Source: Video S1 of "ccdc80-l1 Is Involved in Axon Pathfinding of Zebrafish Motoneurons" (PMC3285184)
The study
The authors knock down ccdc80-l1, a zebrafish homolog of human CCDC80, by injecting an antisense morpholino into 1- to 2-cell-stage embryos. They then examine body muscle, motoneurons and movement, always comparing with embryos of the same stage injected with the same amount of a control morpholino.

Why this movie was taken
It is the control recording for the touch test, in which an embryo is given a tactile stimulus and its motor behavior is filmed; a companion movie shows knocked-down embryos. The text cites this movie for the test at 48 hours post fertilization; the caption itself gives no age. It is a single panel that appears to be ordinary transmitted light, with no fluorescent marker or stain described. One whole embryo is in view at the start. No clock or scale bar is printed, and the frame interval and scale are not stated. The file has 66 frames but only about 16 distinct ones, so many frames are repeats.

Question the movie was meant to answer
Does a control embryo move after being touched, and if so, how and in which direction relative to the stimulus?

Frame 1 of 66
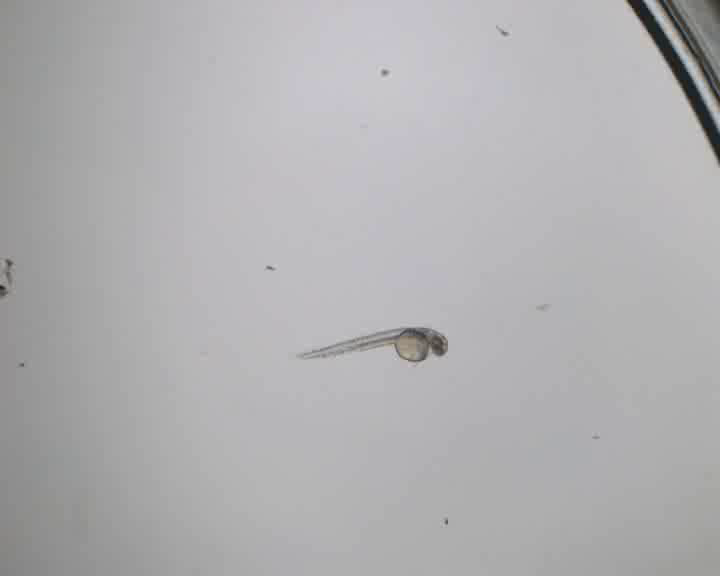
The zebrafish embryo is at rest, its touch-escape circuit intact as far as one can see but not visibly engaged. It is out of its chorion and free to swim, lying with its flank to us, and the trunk and tail extend almost straight behind the large yolk, with no bend that would betray contraction on one side. No probe is in view, so this is the posture before any visible stimulus.

From other work, touch at about two days is sensed by Rohon-Beard neurons in the trunk and tail and by trigeminal neurons in the head. They excite spinal interneurons and hindbrain reticulospinal cells, including the Mauthner cells. Motoneurons then release acetylcholine onto the segmented trunk muscle, whose fibres fire, release calcium and shorten. Crossed inhibition silences the opposite side, so a strong first bend gives way to alternating bends that travel tailward and push the fish forward.

The test probes this whole chain at once: a failed escape could come from sensory neurons, motor axons, synapses or muscle. This control should show what the chain does with ccdc80-l1 intact. The slender, straight body suggests normal gross development, but stillness alone says nothing yet about whether the circuit works.

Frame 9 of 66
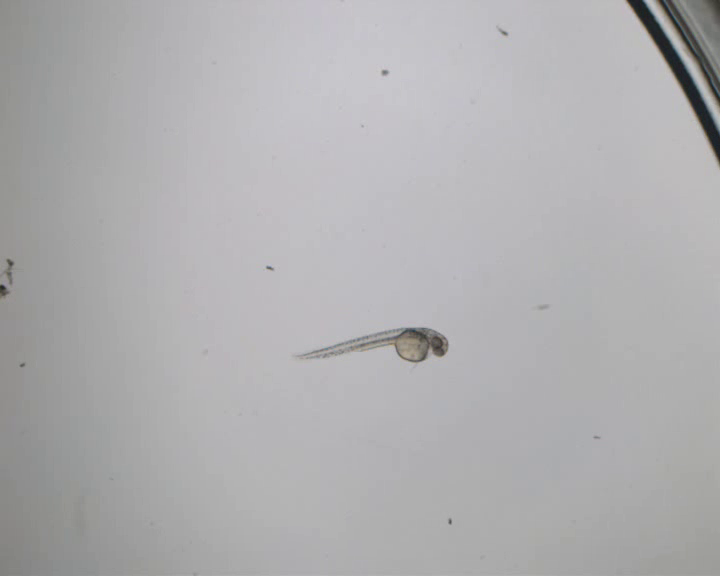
The embryo stays at rest: head, yolk and tail tip hold their positions and the trunk shows no bend, so there is no visible sign that its motoneurons are driving the trunk muscle. No probe has come into view either, so this is still baseline and not a failure to respond.

The quiet fits the cited age. In other work, zebrafish embryos coil spontaneously at roughly 17 to 27 hours, driven by electrically coupled spinal neurons. By two days that activity has faded and swimming mostly needs a sensory trigger. Since the interval is short and of unknown length, the stillness is only consistent with this. It does give a steady reference, so a sudden bend after touch could reasonably be read as evoked. The dark speckles along the trunk, clearer now only because the image has sharpened, are probably melanophores, which also suits about two days.

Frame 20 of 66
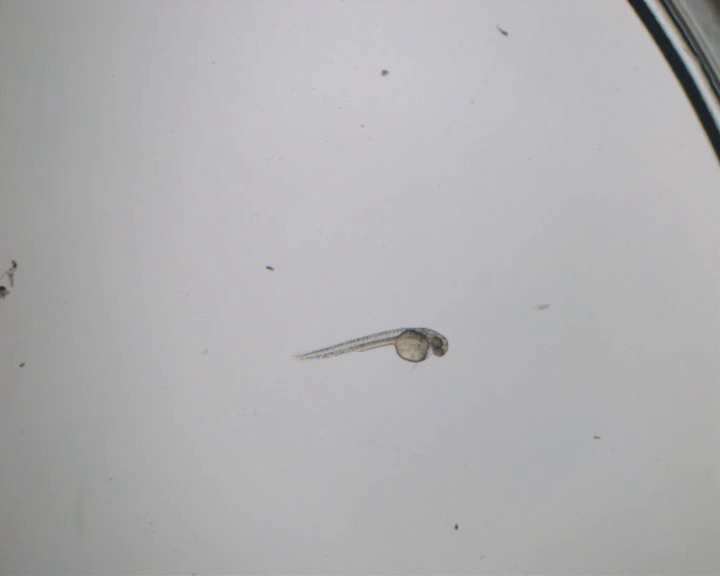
The embryo is still at rest: its head, yolk and tail tip stay where they were and the trunk stays straight, so the trunk muscle shows no sign of a swimming or escape command. No probe is visible, so this remains baseline, now longer, and still says nothing about whether the touch circuit works.

One detail bears on threshold. A single loose particle in the dish has crept by less than a tenth of a body length since the start, while the embryo and most other specks stay put, so any water movement is slow or local. If any of it reaches the embryo, it is not enough to evoke a visible bend. That does not mean the skin ignores water: in other work on roughly one-day embryos, a brisk jet aimed at the tail was used to evoke the touch response (PMC4179717). A drift this slow would deform the skin far less, so silence from the touch neurons is what one would expect. The flow at the skin is unknown here, so this is only suggestive.

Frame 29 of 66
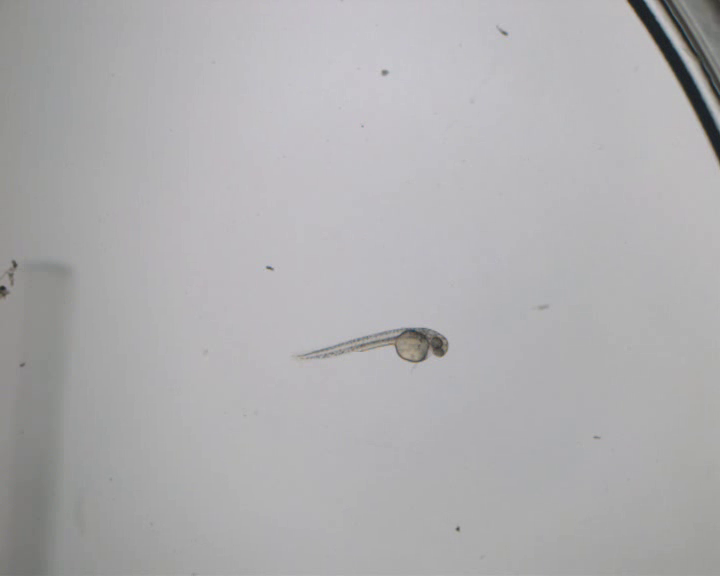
The embryo stays at rest while the stimulus tool arrives: a broad, blunt probe has appeared beyond its tail, about one and a half body lengths away, yet head, yolk and tail tip hold still and the trunk stays straight. Nothing has touched the skin, so its touch-sensing neurons have no contact to report and the lack of movement is not a failed response. The probe's blur suggests it is still above the embryo's focal plane.

The embryo also ignores the tool's shadow and any ripple from its entry. That fits other work in which visually guided escape appears only around day three, after retinal synapses mature, so a later response at contact would more likely be tactile than visual.

The approach comes from the tail side. If contact is made there, Rohon-Beard neurons would be the likely sensors, and in other work tail touch tends to drive forward swimming, whereas head touch favours a sharp turn away.

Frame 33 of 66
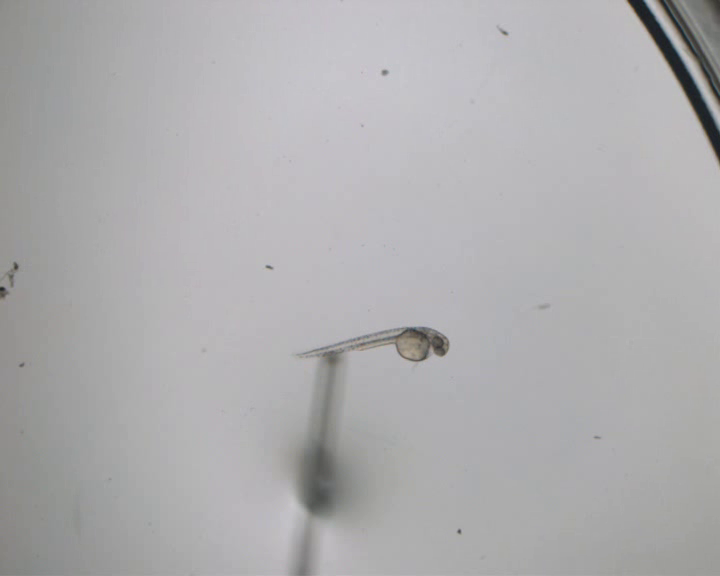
The embryo is now at the point of stimulation and has not yet answered. The probe tip meets the ventral edge of the tail, roughly a quarter of a body length ahead of its end, while the trunk stays straight and the head and yolk hold their place. Contact cannot be confirmed from this single view, because the tip could still lie just above the skin.

If it is touching, the skin there is covered by Rohon-Beard endings, whose membranes depolarise when deformed, in other work partly through Piezo2b channels. Bending usually starts within tens of milliseconds of an effective touch. The straight trunk therefore probably means that contact has not happened, is too light, or is too recent for the muscle to have shortened. It is not yet a failed response.

My earlier note expected an approach from behind the tail, but the probe has come from the ventral side, nearly at right angles to the body. The site is still caudal, so forward swimming remains the likelier outcome.

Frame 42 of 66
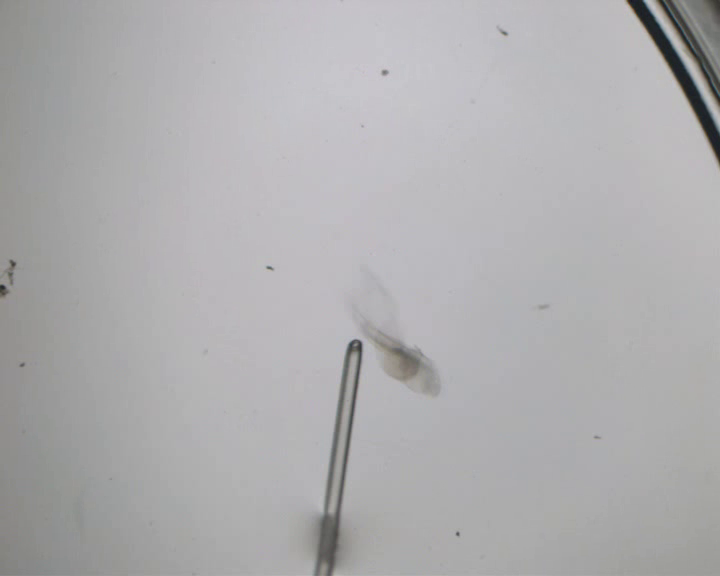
The embryo is now responding: its motoneurons are driving the trunk and tail muscle hard. The tail is smeared into a filled fan that is darker at its two edges, as expected if it swept across and lingered at the turning points while one image was taken. In other work, young larvae beat their tails at roughly 20 to 40 cycles per second (PMC7029186), which would blur like this.

Head and trunk have swung together by roughly 50 to 60 degrees, tail away from the probe and head toward the probe's side, while the yolk has moved only a small fraction of a body length. This is mostly turning, with little forward travel yet. The yolk still bulges to one side in profile, so the embryo is probably still largely on its flank. Trunk muscle bends the body left and right, which in that posture is partly along our line of sight, so a nose-down swing of the whole body suggests some rolling or a push as well as a bend. A push alone explains the fanned tail poorly.

The probe is now sharp and its tip has reached where the body lay near the vent, at the trunk-tail junction. It may have kept moving after the touch, so contact could have been anywhere from there back to the tail edge it overlapped earlier. Rohon-Beard neurons remain the likely sensors either way. The first bend and its latency fall between distinct images.

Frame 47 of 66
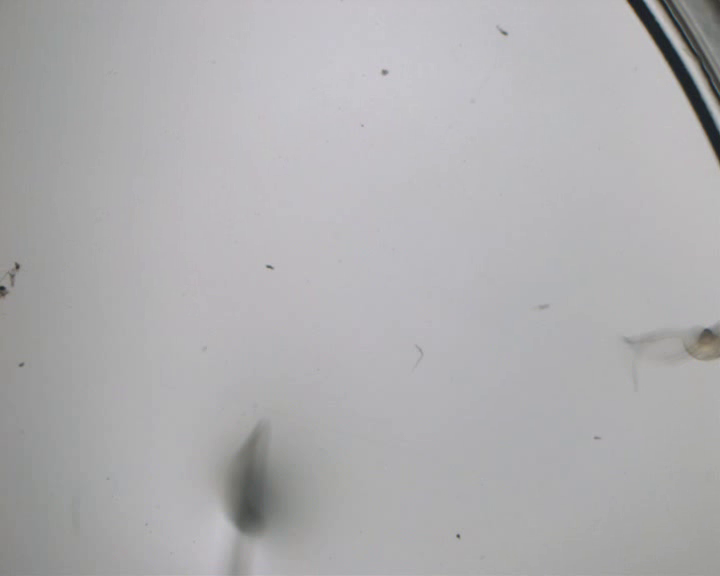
The embryo has turned its response into a true escape swim. Its yolk has travelled about two body lengths from the touch site, head leading and already out of view, tail trailing back toward where it was touched. The probe has meanwhile withdrawn the other way and blurred out of focus, so pushing cannot explain this distance; the trunk muscle must be supplying the thrust.

The tail again shows several faint outlines, one with its end swept sharply aside, so it is probably still beating within a single exposure. In other work, such beating comes from spinal excitatory interneurons driving motoneurons on each side in turn, while crossed glycinergic inhibition silences the opposite side.

The body axis has also swung back by roughly 40 degrees, close to its resting line, so the earlier pivot was a passing swing of the whole body and not the final escape heading. The forward, away-from-probe direction fits the response expected from trunk or tail touch. Beat rate and speed cannot be measured from one distinct step.

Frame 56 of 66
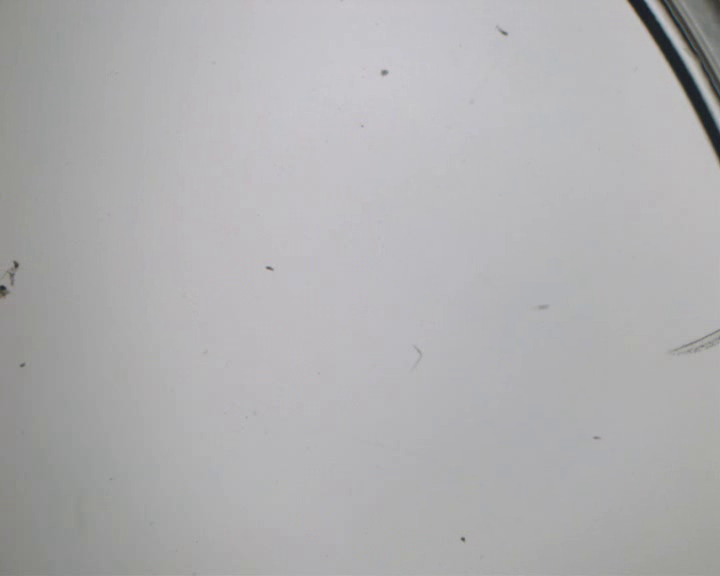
The escape swim has probably run down, leaving the embryo coasting or at rest well away from the touch site. Only its tail is still in view, now a single sharp, gently curved outline with speckles that are probably melanophores, instead of the fan of faint outlines. The tail tip has advanced less than half a body length, far less than the roughly two body lengths covered earlier, and the probe has gone.

In other work, one touch at this age evokes a bout of swimming that outlasts the contact and then stops by itself, as excitation of the spinal swim interneurons and motoneurons decays. That would fit here, but the dish wall curves close to where the head should be and may have stopped the fish. The tail could also have been caught between beats, when it is briefly still.

The test's main answer stands: this control swam head first, away from the probe.

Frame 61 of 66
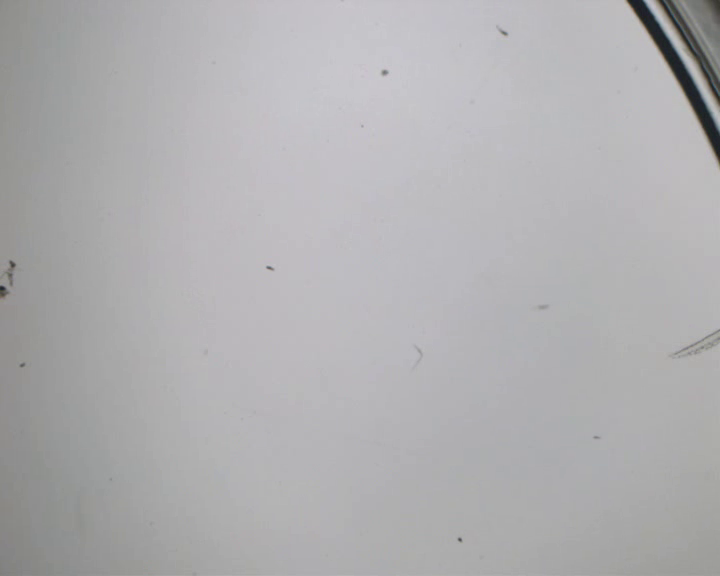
The escape bout has very probably ended, and the embryo is back at rest. Its tail is sharp again and almost exactly where it was, with the tip shifted only slightly and the curve a little straighter, a change small enough to be muscle relaxation or passive settling in drifting water. A tail beating at tens of cycles per second would be unlikely to look still in two distinct images, so my earlier alternative, a tail caught between beats, is now weaker.

The wall explanation changes too. A fish blocked but still driven by its motoneurons should keep sweeping its tail, so the motor drive itself has probably stopped. Whether it decayed by itself or was cut short by contact remains open, since the head is out of view. In *Xenopus* tadpoles, head contact can halt swimming through GABA-releasing hindbrain neurons.

No second bout is visible, and the probe has not returned.

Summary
A two-day zebrafish escapes touch through a short chain: skin sensory neurons excite hindbrain and spinal interneurons, which drive motoneurons and trunk muscle on alternate sides. This is known from other work; the movie shows only its output. Times are frame numbers because the interval is unknown.

In frames 1–29 the embryo lay straight and still, even as the probe arrived (29). At 33 the probe tip overlapped the tail edge, still without a response. By 42 the body had swung roughly 50 to 60 degrees and the tail was blurred into a fan, so its muscle was bending it within a single image, probably after contact somewhere between the tail edge and the vent. By 47 the embryo had swum about two body lengths, head first, with its tail probably still beating. At 56 and 61 its tail was sharp and nearly stationary, so motor drive had very probably stopped. Contact, first bend and latency were not resolved.

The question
Yes. This control moved, first with a turn and a sweeping tail (42), then with forward swimming that carried it away from the touch site (47). The probe withdrew the other way, so pushing does not explain the distance. Specks near the path and a fibre that had lain under the yolk stayed put, which argues against a strong current, though they may be stuck to the dish; the blurred tail is the better evidence for muscle.

The direction needs care. The embryo ended up along its original head-first axis, roughly at right angles to the probe. It moved away from the stimulus, but the movie cannot separate steering away from swimming straight ahead. The companion knocked-down embryo also responds with a fast-moving tail, but it circles and comes to rest within one body length of its starting place. The contrast is therefore in sustained directed travel, not in whether touch evokes movement.

The movie answers clearly whether and broadly how the embryo moved, and partly answers direction. It is one embryo and one trial, with the moment of contact unseen.

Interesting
1. The first visible swing took the head toward the probe's side, yet the escape followed the original axis. The embryo was probably still largely on its flank, where sideways bends are partly hidden along the line of sight. The swing may therefore combine a bend, a roll toward upright and a push by the probe. Confidence is low. High-speed filming from above and from the side, with touches on either flank, would separate them.

2. Swimming stopped near the dish wall, which by the curve of its visible edge lies about 0.7 body length ahead of the resting tail tip. Drive may have decayed by itself, or head contact may have halted it, as in *Xenopus* tadpoles (PMC8699619). I am fairly sure it stopped but unsure why. Repeating the test in a wide dish, or recording fictive swimming from paralysed embryos, would tell.

3. The head still flexes over a rounded yolk and the eye looks only moderately dark. The embryo may be younger than 48 hours, slightly delayed, or treated to limit pigment. The companion knocked-down embryo looks similar in both respects, so this is not peculiar to the control. Confidence is low at this resolution. Measuring head–trunk angle in controls and knockdowns would test it, and would matter because touch responses change quickly with age.

